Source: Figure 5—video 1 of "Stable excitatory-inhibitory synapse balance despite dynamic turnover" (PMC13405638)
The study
The authors build fluorescent reporters and tracking software to follow excitatory and inhibitory synaptic compartments over many hours in living mouse hippocampal neurons grown in culture.

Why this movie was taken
It is a representative recording from the inhibitory-synapse experiments. Primary hippocampal neurons from newborn C57BL/6J mice, imaged at 12 days in vitro, carry three lentiviral reporters: HaloTag-Syb2 (magenta), a presynaptic marker labelled live with the far-red JF646 ligand; tdTomato-Gephyrin (green), an inhibitory postsynaptic marker; and mTagBFP2 (blue), a cell marker that fills neurites. Where magenta and green overlap, the colour tends to white. No drug or other treatment is described. Single panel. Confocal stacks spanning 1.5 µm were taken every 5 min for 15 h at 37 °C; for analysis, stacks were flattened to one plane. The printed clock is in hours:minutes, from 00:00 to 15:00. Scale bar 20 µm.

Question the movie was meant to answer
How do presynaptic and inhibitory postsynaptic puncta, alone or together, behave in position and persistence along neurites over 15 h?

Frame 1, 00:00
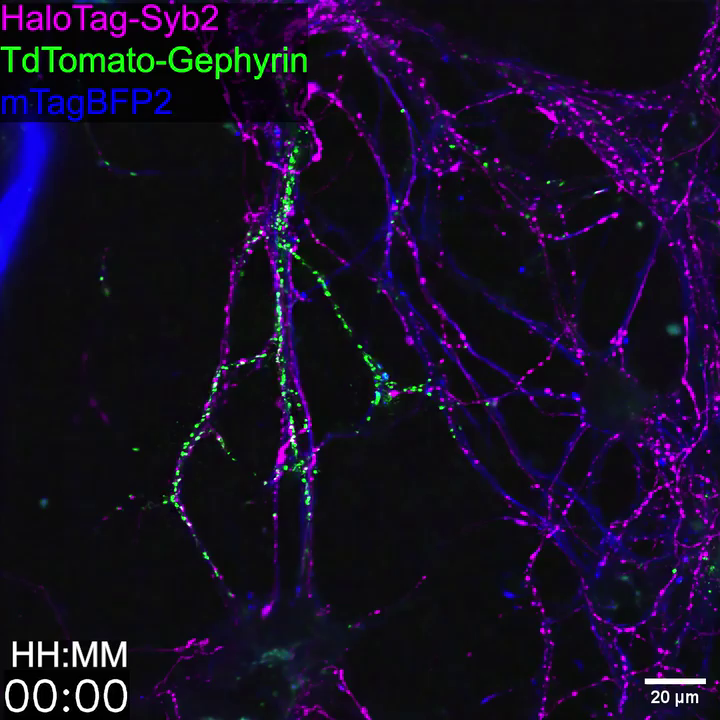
These are young hippocampal neurons that have wired themselves into a network and are still building synapses at 12 days in vitro. Syb2 (synaptobrevin-2) is the synaptic-vesicle SNARE that drives transmitter release, so its puncta mark vesicle clusters in axons, both excitatory and inhibitory. Gephyrin forms a submembrane scaffold that, from other work, holds GABA-A and glycine receptors opposite inhibitory terminals. An inhibitory synapse should therefore appear as the two side by side. Both sides continually exchange molecules, and vesicle clusters can travel along axons; the recording asks whether paired puncta stay put and last longer than unpaired ones.

At the start, many compartments already exist. Syb2 beads line axons throughout the network, whereas gephyrin is concentrated in a few processes, chiefly the long fascicle rising from the lower cell body and its side branches, probably dendrites of the few neurons expressing that reporter. Several gephyrin clusters there overlap Syb2, making them candidate inhibitory synapses, though flattening the stack could superimpose unconnected neurites. Many Syb2 puncta have no gephyrin partner; they may be excitatory boutons, transport packets, or terminals on dendrites without tagged gephyrin. Gephyrin clusters lacking Syb2 may likewise face unlabelled axons. A single frame cannot show which are mobile.

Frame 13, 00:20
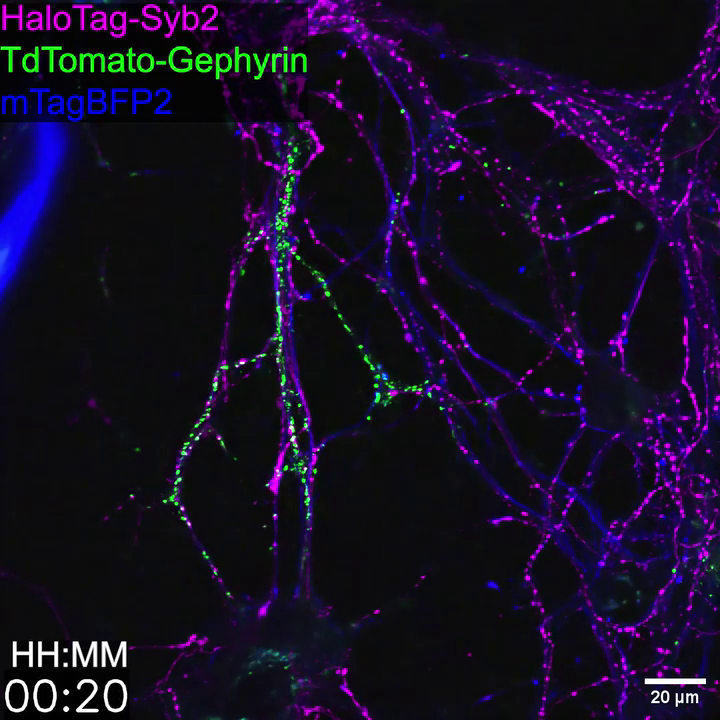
The inhibitory postsynaptic scaffold holds its layout while parts of the axonal vesicle population rearrange. Gephyrin clusters keep the same dense arrangement along the main fascicle, its looping side branch and the branch point to its right, and many overlaps with Syb2 remain there. Twenty minutes is long enough for proteins to exchange within a cluster, so a steady array probably reflects scaffolds anchored beneath the membrane rather than fixed molecules, though individual clusters in the crowded stretches cannot be matched with confidence.

Syb2 is less uniform. An elongated accumulation beside the lower part of the fascicle appears to shift several micrometres toward the lower cell body, without an obvious matching shift in the neighbouring gephyrin. That net rate is far below fast axonal transport, so this may be a slowly remodelling varicosity or a moving axon tip rather than a single vesicle packet. The sparse neurites at the left dim, but they may simply be leaving the thin imaged volume, so this is not evidence of synapse loss.

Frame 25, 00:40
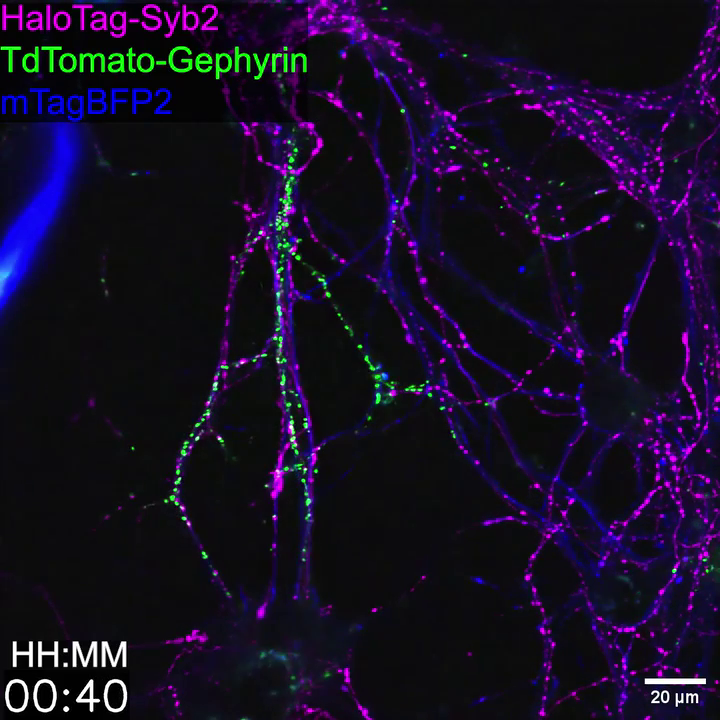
The inhibitory scaffold still keeps its layout while the axons beside it make small local changes. Gephyrin clusters continue to line the main fascicle, the looping branch and its crossbridge, and Syb2 overlaps persist on that branch. This extends regional stability to 40 minutes, although tightly packed clusters could still exchange places or merge unnoticed.

Next to the upper fascicle, a small Syb2-positive tangle repeatedly changes outline, briefly forming a loop, while nearby gephyrin stays largely in place. This is probably a thin axonal branch flexing or probing, with vesicles redistributing inside it; no new contact can be established. The elongated Syb2 accumulation lower down shows no clear further advance toward the cell body, so its earlier shift was not steady transport and fits a remodelling varicosity better. Faint gephyrin-bearing neurites at the left become clearer again, supporting a focal change rather than loss.

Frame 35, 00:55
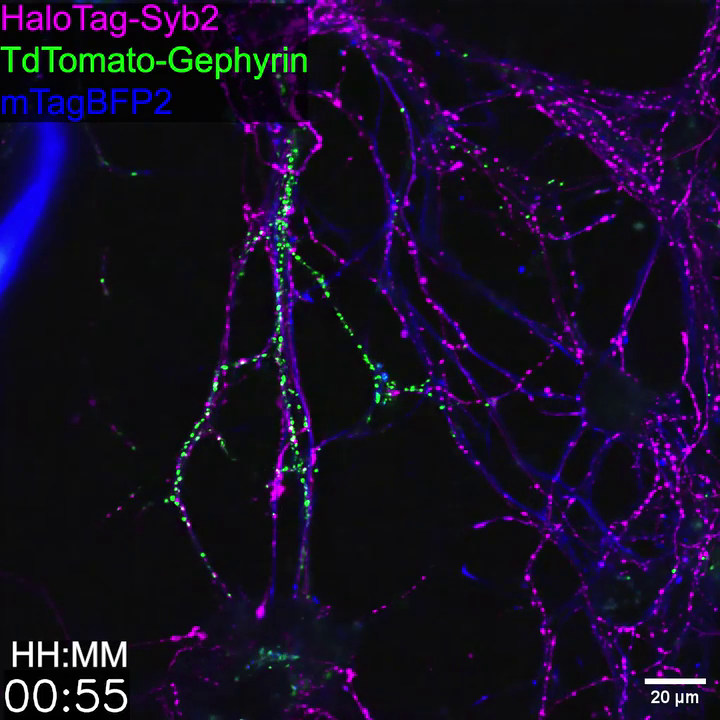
The synaptic layout holds while other structures move around it. A broad, smooth structure bright in the mTagBFP2 channel at the left edge withdraws about 4 µm from the network over 15 minutes. Neighbouring puncta keep their positions, so this is not stage drift, and its outline shifts as one rigid piece about 15 µm wide. It may be a thick cell process partly out of the imaged plane, but a loose fluorescent fibre would look the same, so its movement cannot be read as glial motility.

To the right of the lower cell body, a compact mTagBFP2-filled body moves about 6 µm through open space, as a growth cone might. Beside the upper-middle fascicle, a thin mTagBFP2-positive side process broadens into a small triangular tip. This resembles a growth cone or lamellipodium, where actin probably spreads the membrane. No Syb2 or gephyrin cluster clearly accumulates there, so it shows motility rather than synapse formation.

Gephyrin still lines the fascicle and the looping branch, with Syb2 overlaps persisting on the crossbridge. The elongated Syb2 accumulation also stays in place, again favouring a local varicosity.

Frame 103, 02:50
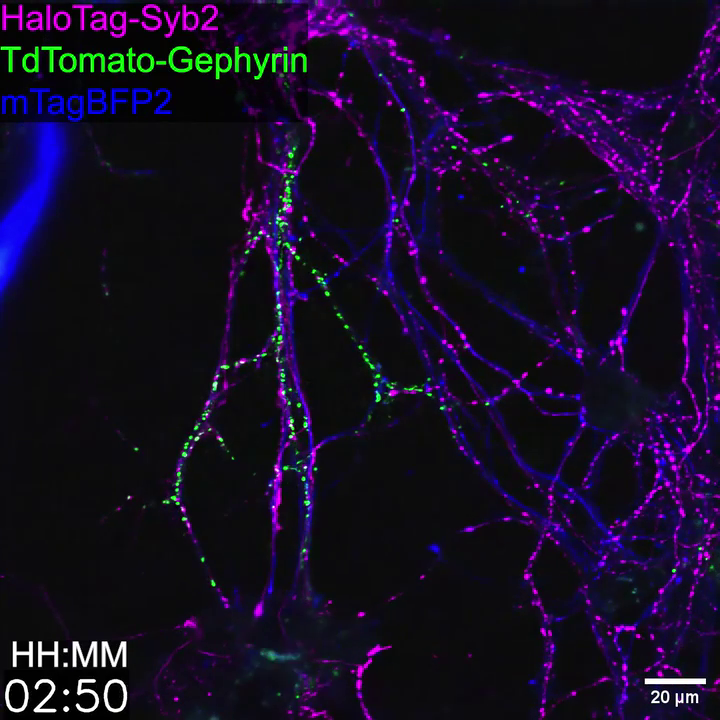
The inhibitory scaffold keeps its regional layout for nearly two more hours while axons and thin processes remodel around it. Gephyrin lines the same fascicle, looping branch and crossbridge, and Syb2 overlaps persist there, even if individual clusters have turned over. The elongated Syb2 accumulation beside the lower fascicle thins and stretches, and its leading end pushes about 10 µm toward the cell body. That weakens my reading of a stationary varicosity and begins to suggest an advancing axon tip. On the fascicle below the crossbridge, a smaller Syb2 swelling becomes distinct from about 01:30.

To the right of the lower cell body, a Syb2-rich axonal process bends and reaches roughly 15 µm toward the open space, probably by exploratory growth, although it could be an existing branch coming into focus. Nearby, the small mTagBFP2-positive, Syb2-poor body sits almost still at first, then shifts about 10-13 µm and rounds up, perhaps a motile process tip.

On the sparse left neurite, two gephyrin puncta draw together from about 4 to 3 µm apart, their brightness fluctuating as focus changes. The scaffolds themselves can therefore slide slowly. The broad structure at the left edge barely moves.

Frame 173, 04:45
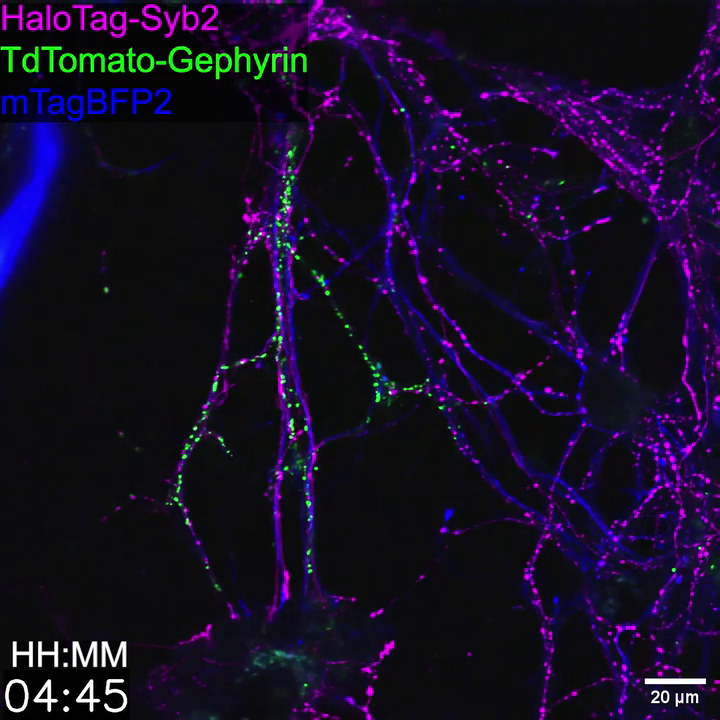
Vesicle-rich material is now moving along axons beside a regionally steady inhibitory scaffold. The Syb2 accumulation next to the lower fascicle slides about 25-30 µm nearer the lower cell body, most of it between 04:05 and 04:25. An mTagBFP2-filled strand is already visible ahead of it by 03:40, so my reading of a stationary varicosity was too strong: an axon tip growing along the fascicle, with vesicles running into it, fits better. The Syb2 swelling below the crossbridge creeps the opposite way, away from the cell body, by about 4 µm.

The two gephyrin puncta on the sparse left neurite keep converging and are one brighter punctum by 04:30, with Syb2 still beside it. Two scaffolds have probably merged. Inhibitory boutons also merge and split in other hippocampal cultures (PMC13225912).

Right of the lower cell body, a second Syb2-bearing process extends about 10 µm and meets the compact mTagBFP2-filled body at about 03:25; the body then passes to its other side by 04:45. The body trails its own thin shaft, so it is probably another process's growth cone crossing this axon. No gephyrin gathers there. The Syb2-rich branch beside the cell body reaches further and then draws back, so its growth is not steady.

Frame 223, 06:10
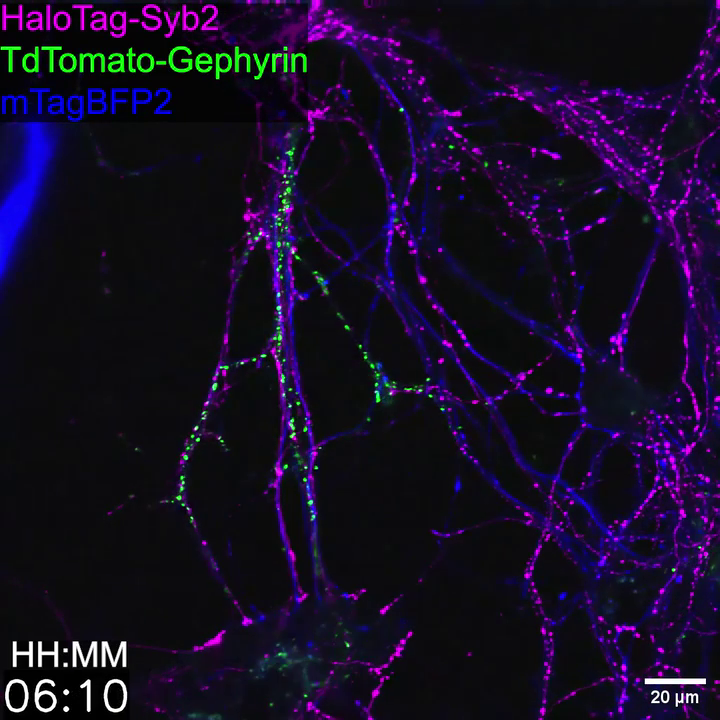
The synaptic network keeps its overall layout, but the lower cell body and its neurites shift, probably under changing tension. The base of the main fascicle bends sideways by roughly 4-5 µm, and the lower end of the looping branch moves about 5 µm the same way along the cell margin. Gephyrin puncta remain along that branch as it straightens, so its scaffolds are anchored to the neurite, not to a fixed place in the dish. The Syb2 accumulation that travelled down the fascicle loses its compact form on reaching the cell body, either dispersing or merging with the axons there.

On the fascicle, the other Syb2 swelling climbs about 9 µm away from the cell body and reaches the crossbridge junction. It leaves a Syb2-bearing strand behind it while gephyrin beside it keeps its spacing, so an axon tip is probably creeping along the dendrite past existing scaffolds.

The merged gephyrin punctum at the left fades irregularly while the Syb2 punctum beside it persists. Scaffold loss is plausible, although a small focus shift could still explain it. The compact mTagBFP2 body moves about 10 µm further from the Syb2 process it crossed, as an independent growth cone would; the process stays behind with a small fork.

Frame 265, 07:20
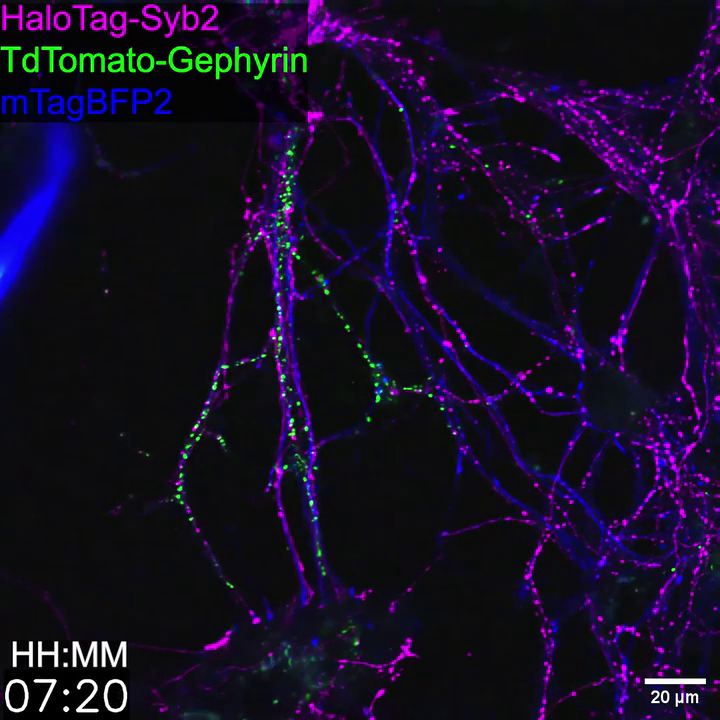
A Syb2-rich swelling passes the crossbridge junction on the main fascicle, advancing about 6 µm further from the lower cell body, while gephyrin there keeps its arrangement. At roughly 5 µm per hour it moves far too slowly for a transported vesicle packet. It is probably the vesicle-filled tip of an axon growing along the fascicle, and it passes established scaffolds without any visible gathering of new gephyrin.

Gephyrin still lines the main fascicle, looping branch and crossbridge beside Syb2. The lower part of the looping branch bends about 3 µm further toward the fascicle, carrying its gephyrin clusters with it, as expected of scaffolds tethered to the dendrite. Over the lower cell body, gephyrin puncta become more numerous, by assembly or by the cell surface coming into the imaged depth.

The broad structure at the left edge swings back toward the network by roughly 7 µm, mostly after 07:05, while neighbouring puncta stay put. The lone gephyrin punctum at the left brightens and dims several times, ending compact and overlapping Syb2. This weakens scaffold loss; slight focus shifts are likelier.

On the Syb2 process that the mTagBFP2 body crossed, the small fork is lost and the end draws back a few micrometres, probably exploratory retraction.

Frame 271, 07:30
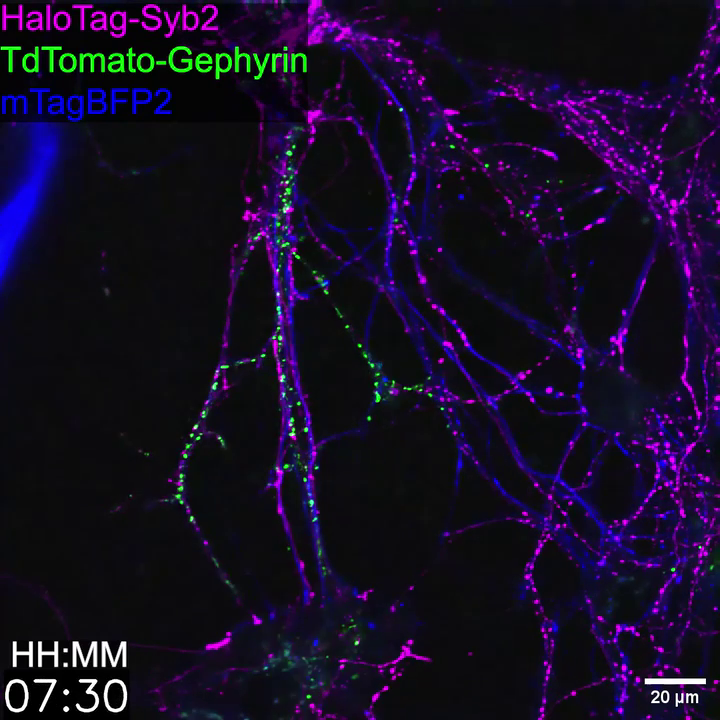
The Syb2-rich axon tip on the main fascicle slips back after passing the crossbridge junction. Its compact end gives way to a longer streak, with the leading edge about 2 µm nearer the lower cell body, while gephyrin along the crossbridge and fascicle keeps its arrangement. Vesicles are probably spreading back along the shaft as the tip retracts, a hesitation common in growing axons, although overlapping axons could produce part of the change. Presynaptic material thus rearranges within minutes beside a steadier inhibitory scaffold.

Right of the lower cell body, a Syb2-bearing process reaches about 4 µm further into open space, without gephyrin at its tip.

The broad structure at the left edge gives up most of its recent advance, withdrawing roughly 6 µm, mostly by 07:25, while nearby puncta keep their positions. So quick and complete a reversal fits an object swinging as a whole better than a cell edge protruding and retracting.

The lone gephyrin punctum at the left dims and blurs without moving, supporting a focus change rather than scaffold loss.

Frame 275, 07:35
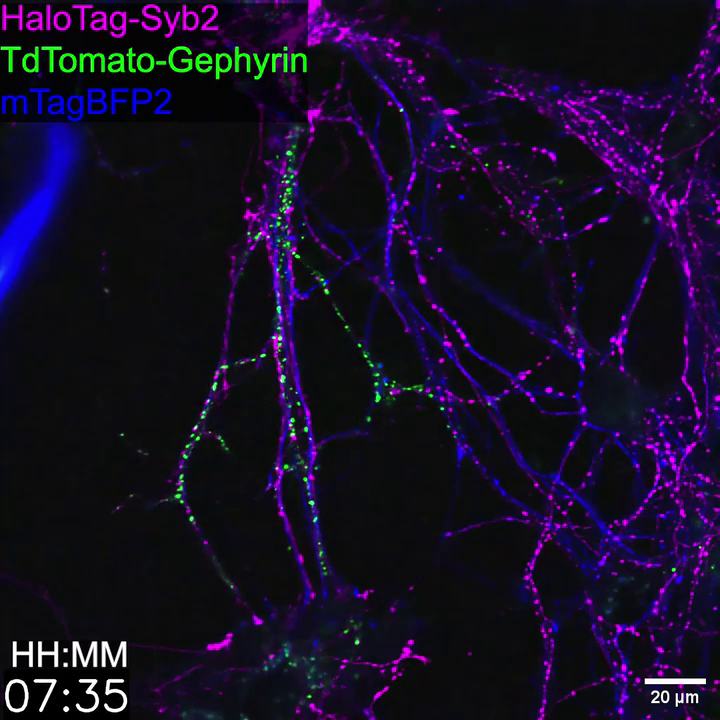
The broad structure at the left edge swings back toward the network by about 5-6 µm within five minutes, its second reversal in a quarter of an hour. The lone gephyrin punctum and its Syb2 neighbours stay in place, so the structure itself moves. Both of its margins shift together and it does not widen, so the whole object sways sideways. A process pulled from outside the field could do this, but so could a loose fibre in the medium, and the movement says nothing certain about cell behaviour.

The thin mTagBFP2-bearing process beside it now shows a shorter, clearer distal stretch, and its gephyrin spot dims. Its tip may have retracted, but the far end was already faint, so a focus shift fits as well.

Gephyrin keeps its layout along the fascicle, crossbridge and looping branch. The Syb2 streak at the crossbridge junction persists, so the axon tip has not yet regained its compact form or its advance.

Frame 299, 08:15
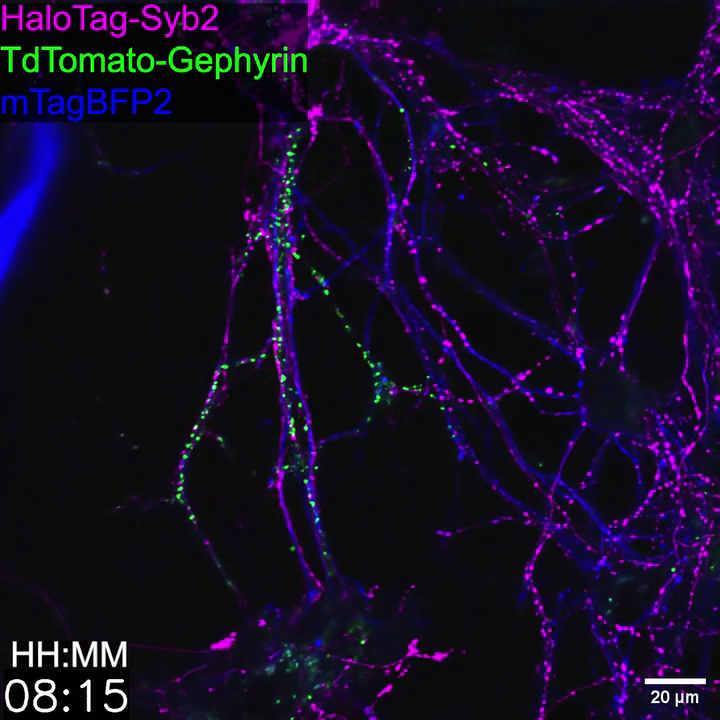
The Syb2-rich axon tip on the main fascicle regains the ground it had lost. By 08:15 its compact end lies above the crossbridge junction again, about 3 µm further from the lower cell body than at 07:35, with a Syb2-bearing strand behind it. Gephyrin beside it does not rearrange, so the tip is probably still growing past existing scaffolds.

Right of the lower cell body, the Syb2-bearing axonal process reaches out again by about 6 µm around 07:55 and then holds until 08:15. Its repeated reach and withdrawal resembles exploratory growth; no gephyrin gathers at its tip, so no inhibitory contact is shown.

The broad structure at the left edge stays almost still until 08:00, jumps about 4-5 µm toward the network at 08:05, then swings away by about 9 µm by 08:15. The lone gephyrin punctum and its Syb2 neighbours stay put, so it again moves alone.

The thin mTagBFP2-bearing process beside it regains its faint far stretch, and the gephyrin spot near its bend sharpens. Their joint return favours the focus explanation over tip retraction, though regrowth is possible. Gephyrin keeps its layout along the fascicle, crossbridge and looping branch. Its dimming near the loop's lower end may be a focus shift.

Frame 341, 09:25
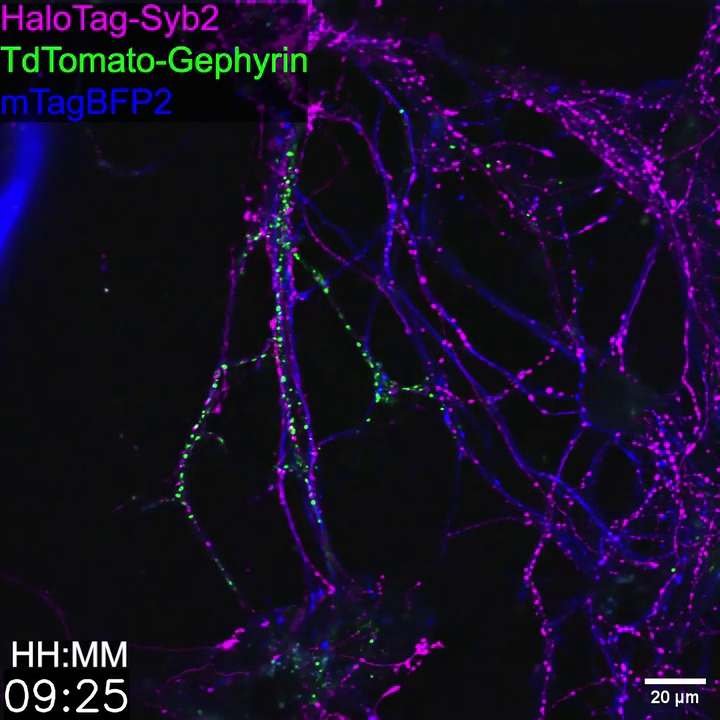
The Syb2-rich axon tip stops climbing just above the crossbridge junction while the inhibitory scaffold keeps its layout. It gains about 3 µm more, becomes compact by 08:50-09:00, and then stays in place to 09:25. Nearby gephyrin shows no matching buildup. Vesicles have probably pooled in a stalled tip or a forming varicosity, with no sign of a new inhibitory synapse.

The lone gephyrin punctum at the left sharpens by 08:50 and remains compact, overlapping Syb2. Gephyrin along the lower looping branch also becomes clear again, so both earlier dimmings fit focus changes better than scaffold loss.

The broad structure at the left edge first swings about 4 µm back toward the network by 08:20, then drops away by some 7 µm between 08:30 and 08:35 and nearly stops. A jump this abrupt, with an unchanged outline, again suits an object moving as a whole.

Right of the lower cell body, the Syb2-bearing process reaches about 4 µm further by 08:30, then draws back 5-6 µm and ends with a more compact tip, so its reach was again not maintained.

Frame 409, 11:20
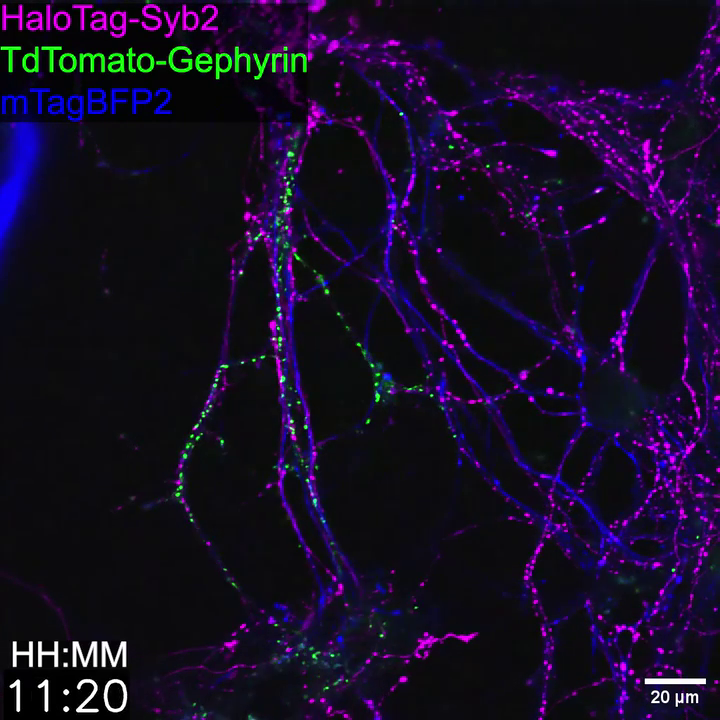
The Syb2-bearing axonal process right of the lower cell body advances again, by about 11 µm net. It gains little until 10:20, reaches out mainly by 11:00, and is still extended at 11:20. Its shaft now runs on from a Syb2 axon lying across the cell body, so vesicles probably fill the lengthened shaft from there. No gephyrin gathers at its tip, and earlier reaches were partly lost, so lasting growth is unproven.

The Syb2 accumulation above the crossbridge junction holds its place for the whole interval, as a stalled axon tip or a varicosity retaining its vesicles would. Gephyrin keeps its layout along the fascicle, crossbridge and looping branch, while neurites at the fascicle's base drift about 2-3 µm sideways, probably under tension.

The lone gephyrin punctum at the left is compact at 09:45, fades by 10:20 and stays dim, while weak Syb2 remains. This longer dimming reopens scaffold shrinkage as a possibility, but past recoveries make focus change hard to exclude. The broad structure at the left edge withdraws only 2-3 µm more.

At the top of the network, a rounded Syb2-filled body appears at about 11:20, perhaps an axonal swelling.

